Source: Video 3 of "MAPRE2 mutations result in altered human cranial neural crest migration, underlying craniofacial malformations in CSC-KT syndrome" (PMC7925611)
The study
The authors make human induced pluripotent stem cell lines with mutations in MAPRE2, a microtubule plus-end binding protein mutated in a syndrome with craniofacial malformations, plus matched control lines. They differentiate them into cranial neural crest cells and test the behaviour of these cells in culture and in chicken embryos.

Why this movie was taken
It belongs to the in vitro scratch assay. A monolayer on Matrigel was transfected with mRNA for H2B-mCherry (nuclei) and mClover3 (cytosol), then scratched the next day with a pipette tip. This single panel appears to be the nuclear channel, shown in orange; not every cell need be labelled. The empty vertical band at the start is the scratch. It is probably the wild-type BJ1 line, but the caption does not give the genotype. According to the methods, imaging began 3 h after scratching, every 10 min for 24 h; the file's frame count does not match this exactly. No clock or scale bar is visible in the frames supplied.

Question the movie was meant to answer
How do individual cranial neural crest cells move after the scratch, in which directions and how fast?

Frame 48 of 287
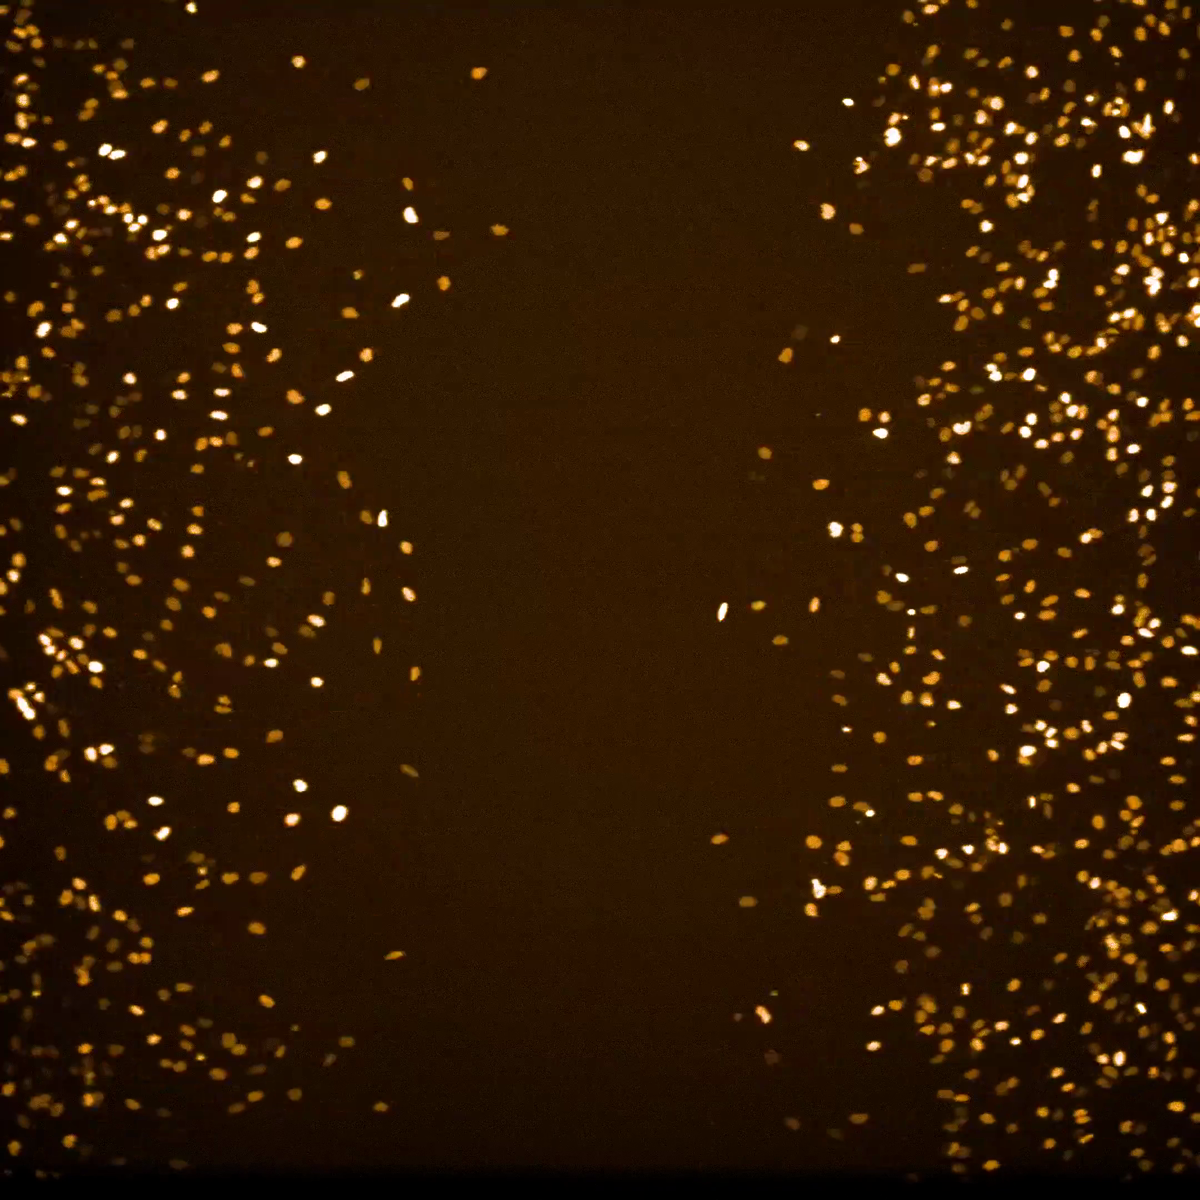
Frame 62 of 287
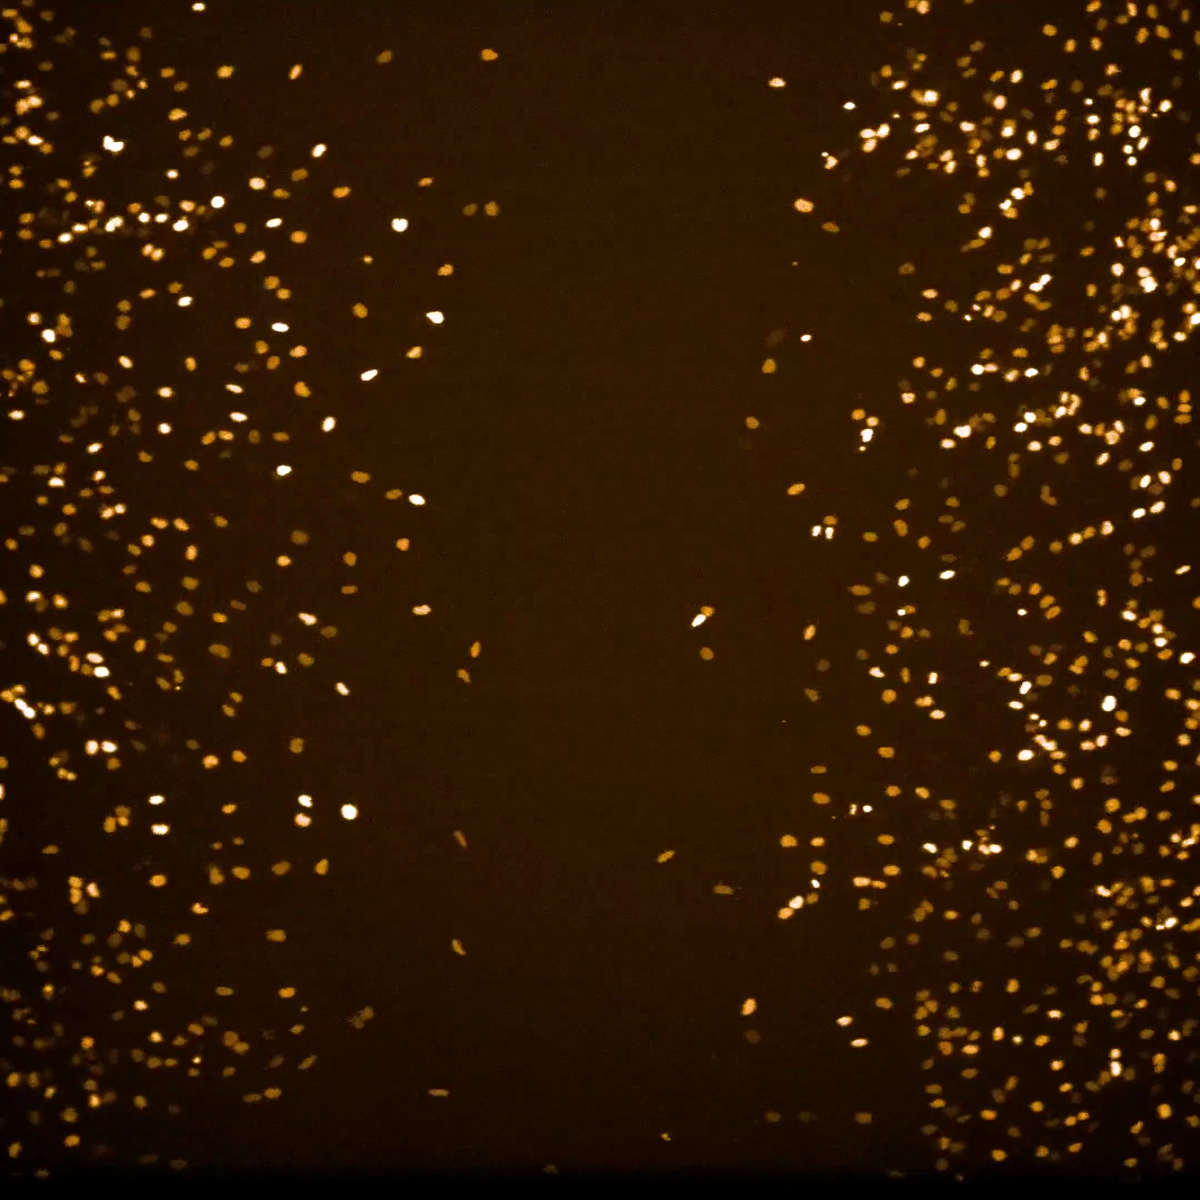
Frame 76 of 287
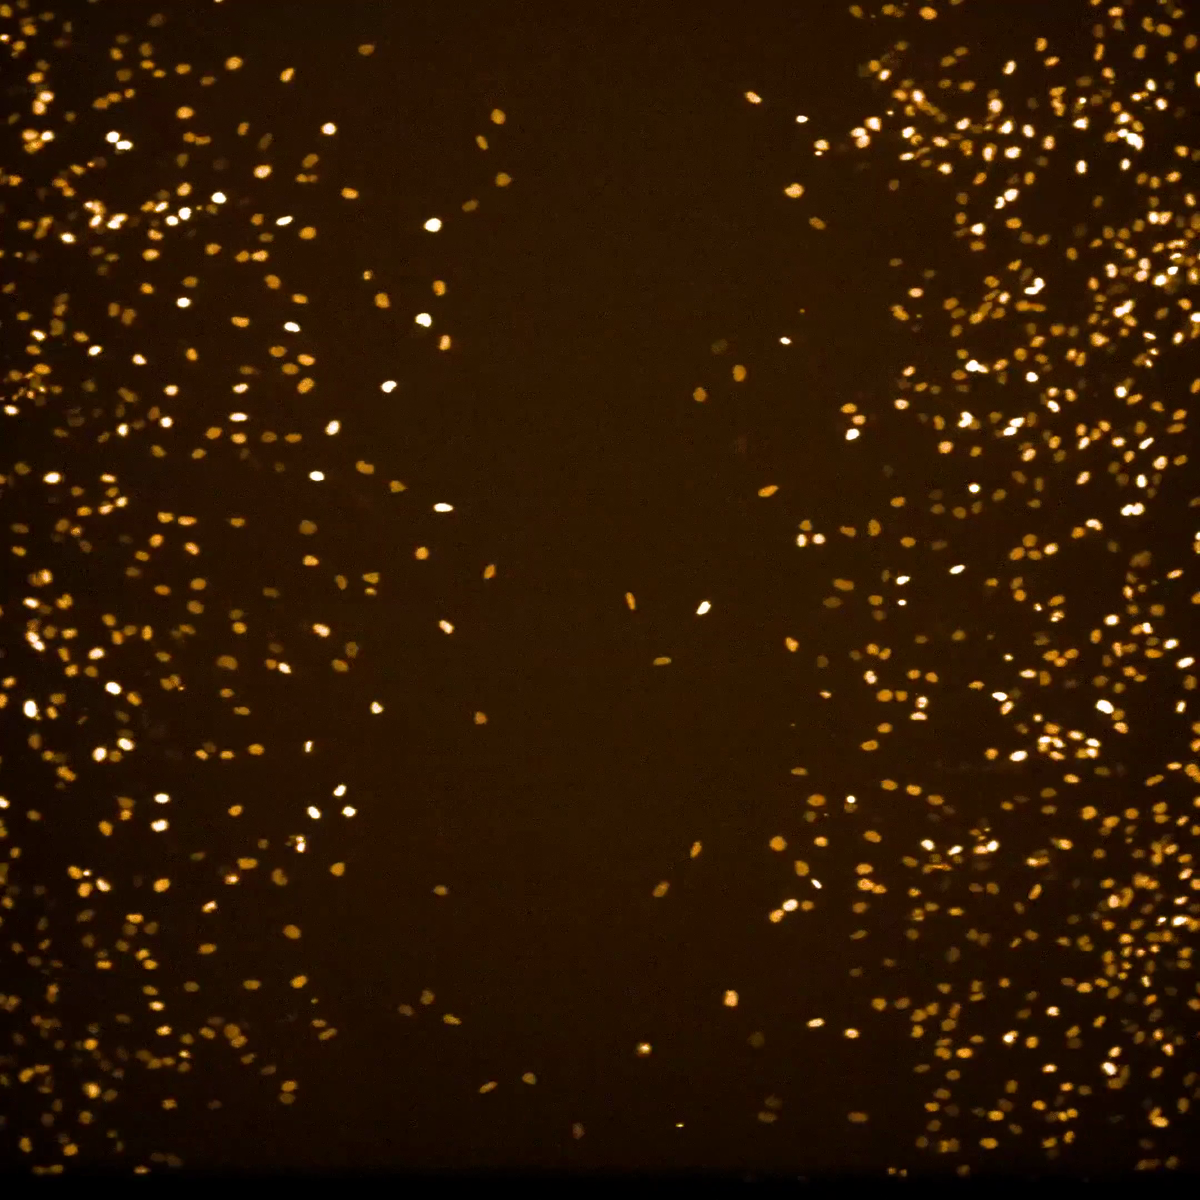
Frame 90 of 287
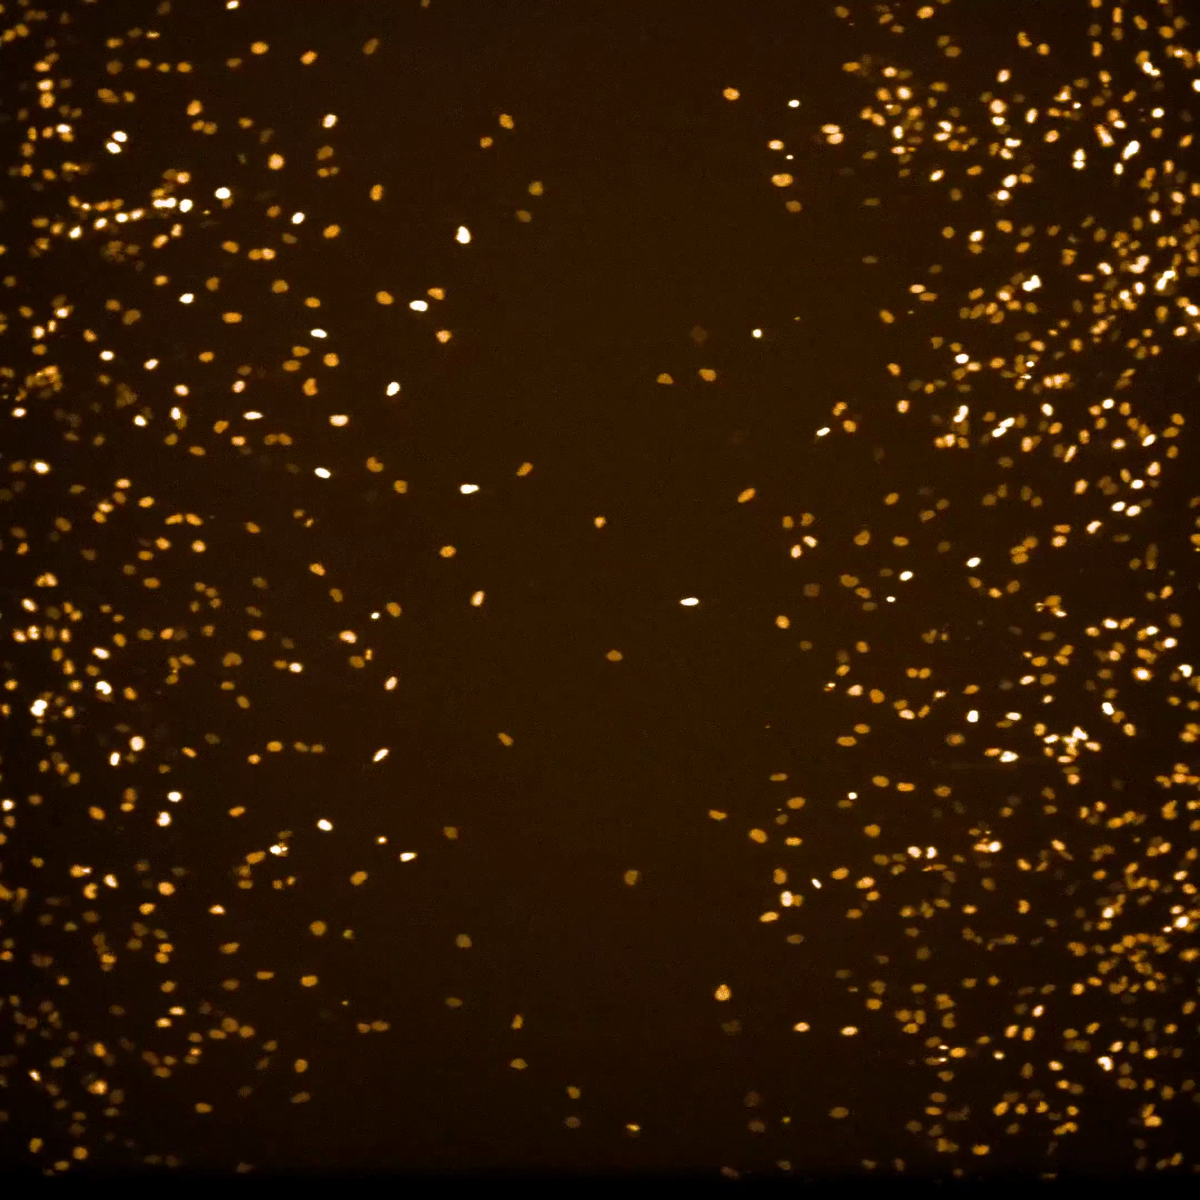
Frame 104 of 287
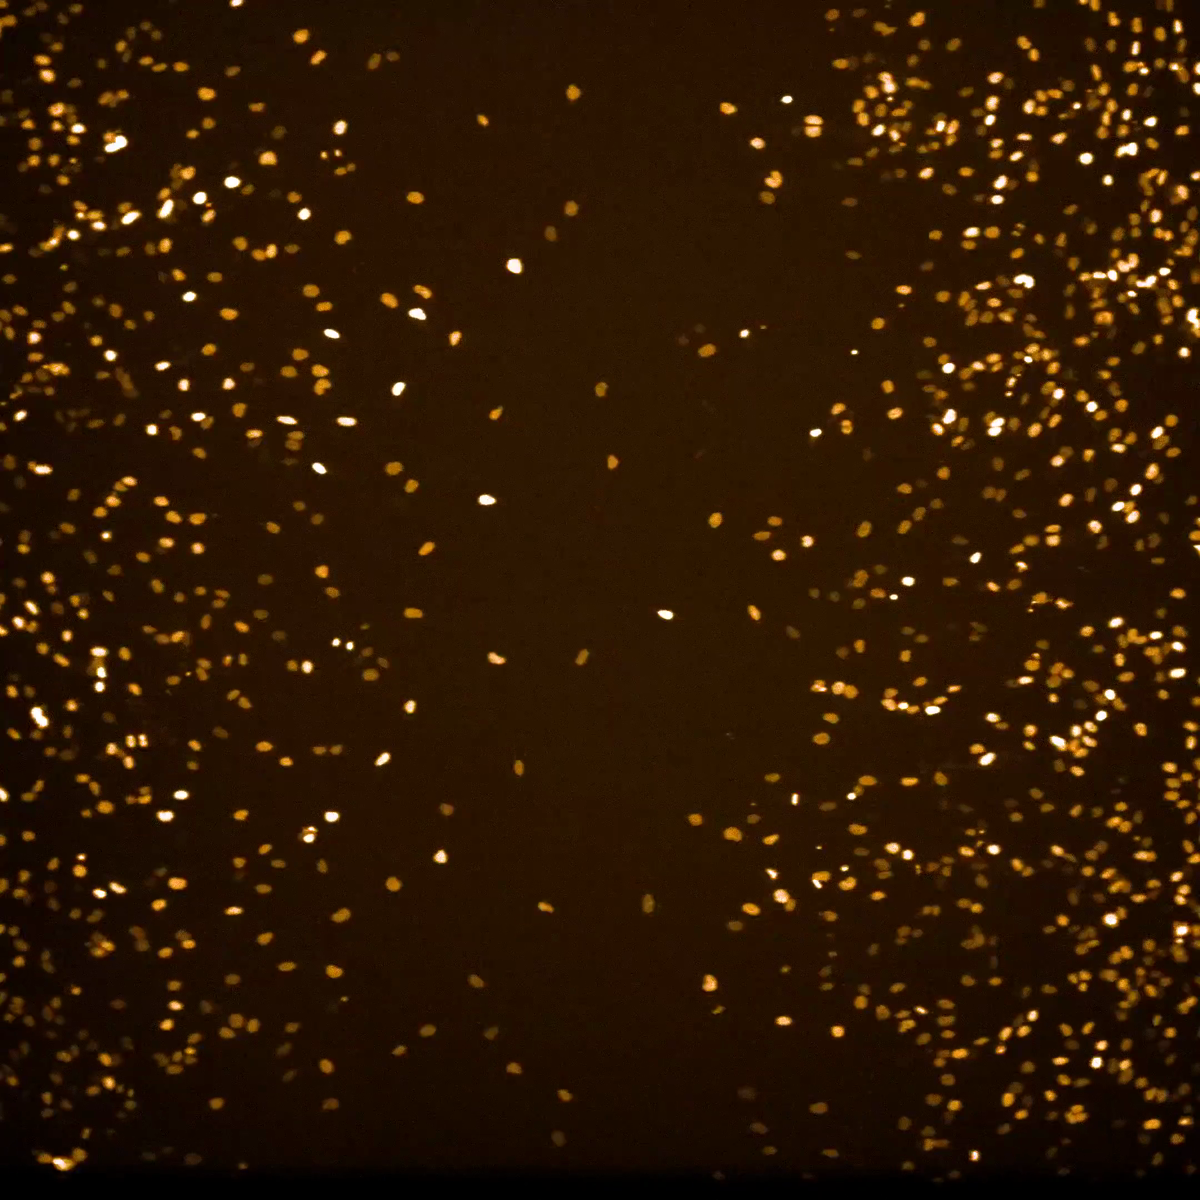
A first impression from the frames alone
Contact response is slow and inconsistent: some cells part after an hour or more, others overtake or stay together. Seen: a dim follower slips past a bright leader and runs into the gap (frames 62 to 76); a mid-gap pair sits about two lengths apart, then separates along the strip to five (frames 108 to 136); other close pairs advance together. The notes use the cytosol movie to show contacts of about half an hour to over an hour. Known from other work: contact inhibition in animal-model neural crest involves protrusion collapse and repolarisation. Inference: these human cells may have a weak or delayed response, or one that depends on where they touch (end to end versus side by side). Microtubule dynamics are a plausible influence on that delay, so the delay itself could be a MAPRE2 phenotype.

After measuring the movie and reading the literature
Touching neural crest cells linger, without clear recoil
In one wild-type culture, human neural crest cells that met in a scratch often stayed in contact for an hour or more and then parted, stuck or passed, with no measurable common recoil at first touch, but crowding and unlabelled cells prevent a test of whether touch causes a delayed one.

First, what could not be tested. The field is crowded and partly labelled: only 2 of 1331 scored collisions were clean, and about 63 of 69 low-density approaches had an unlabelled body nearby at some time. There is no contact-free control of useful size, no biological positive control, no mutant and no second field; all three movies are one wild-type field. Contact geometry and protrusion collapse were not measured.

What is seen: neural crest cells of animals are known for recoiling on touch. Here, both collisions named by the first reader are real. A dim follower reaches a bright leader, lies along it for about 95 min, slips past and leaves, with no unlabelled cell between them. Two other cells join by a long arm for about two and a half hours, with interruptions, then part; by then one touches an unlabelled neighbour. Frames are doubled, so one main frame is about 5 min. Across 115 low-density bouts the median contact was 80 min, and about 72 lasted an hour or more.

Does touch change movement? In the half hour after a new contact, motion toward the partner was not reduced: 133 windows from 81 low-density pairs, +0.67 [-0.04,1.42], where reversing a quarter of collisions would give about -1.1. Sharp turns were no commoner. Pairs made by shifting one track so the cells never met rebounded and turned about as often as 69 real approaches. Common prompt reversal is therefore unlikely; a response in about a tenth is not excluded. Both comparisons use a background that itself contains contacts.

One difference is firm at both distances: real pairs pass less often, 13 of 69 against 0.41 in sham pairs, and 0.12 of 112 against 0.32. Bodies obstruct each other, by whatever mechanism.

Several results cut against plain obstruction. When sham pairs are also kept 15 px apart, real pairs linger longer (60 vs 43 min; 70 vs 58), as adhesion or jamming would give. Without that floor, real pairs slow more on meeting. Real pairs also approach more slowly than sham. At contact end cells separate faster than controls (-1.40 [-1.95,-0.81]), though not faster than sham pairs at low density; I infer selection, and delayed repulsion stays possible.

The source paper measures speed; supplementary figure pages were not viewed. The nearest opened work, PMC3773336, already shows parting, sticking and walking past, with most pairs apart by 30 min. What remains is a modest lead about one human field; the delay and its link to MAPRE2 are untested.

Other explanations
1. Weak contact inhibition in a minority, or protrusion collapse without nuclear reversal (~25%). For: less passing, (b) and (d) above. Against: no excess turns or rebound; a 25% reversal would show, about 10% would not. Protrusions were not measured.
2. Lingering by adhesion (~12%). For: longer dwell than size-matched sham; arm contact in event B. Against: unmatched dwell is no longer than sham. Not tested with junction markers.
3. True delayed contact inhibition (~10%). For: 2 of 2 named events end in parting after 1.5-2.5 h and faster motion apart at contact end. Against: low-density separation does not exceed sham.
4. Unlabelled third cells drive partings. For: about 63 of 69 approaches had an unlabelled body nearby; at t56, 35 unlabelled bodies, debris included, against 20 labelled nuclei in mid-gap; event B. Against: event A has none between the cells. A confound across the set, compatible with all the above.
5. Contact geometry sets the outcome: not measured.
6. MAPRE2 or microtubules set a delay: no mutant movie; untested.
7. Tracking, drift or repeated-frame artefact: rejected for the 2 named events, visible in three channels.

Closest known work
Nearest opened: PMC3773336 (passages). Neural crest collisions in 2D and on 1D lines. Same: cells part, adhere or walk past; contact is not broken at once; head-to-head touch gives a stronger response (citing earlier work). Differs: most pairs had moved apart 30 min after collision and polarity switched at once. What is left as new: contact times in one human iPSC-derived wild-type field (median 80 min, 115 bouts) with no common reversal, in crowded, half-labelled conditions that are not comparable with isolated collisions.
PMC4552721 (passages): migratory crest breaks contacts quickly, premigratory crest stays attached (E- to N-cadherin). Precedent for long contact; isolated-collision assay.
PMC5705211 (passages): human iPSC crest time-lapse, dispersal and velocity; no collision scoring in the passages returned.
Abstracts only: PMC5988567, PMC5161303, PMC3877381, PMC8431534, PMC12083869. Kadir 2011 and Stramer 2010, on microtubules in contact responses, seen only in the reference list of PMC3773336; not opened.

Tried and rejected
First tracker (16-px gate) lost leaders that jump up to ~40 px per 10 min; rebuilt. Free-cell controls (57 windows, 16 cells) were too few; their apparent attraction to the partner (+1.73 low density) was discarded. First sham test wrapped tracks round the image; it gave slower closing after onset (0.5 vs 3.0) and, at low density, faster separation (3.70 vs 2.68), both contrary to my reading; wrap jumps contaminated its means, and it was replaced by unwrapped medians. One version returned nothing. The <30 px nuclear test misses arm contacts such as event B, so cytosol contact was also scored. Across all 1331 scored collisions sharp turns in approaching cells were fewer than control (0.17 vs 0.22), and in 18 opposite pairs 0.22 vs sham 0.42, but equal at <40 px (0.42 vs 0.43); I do not build on this. Brightfield masks break up flat cells and include debris.

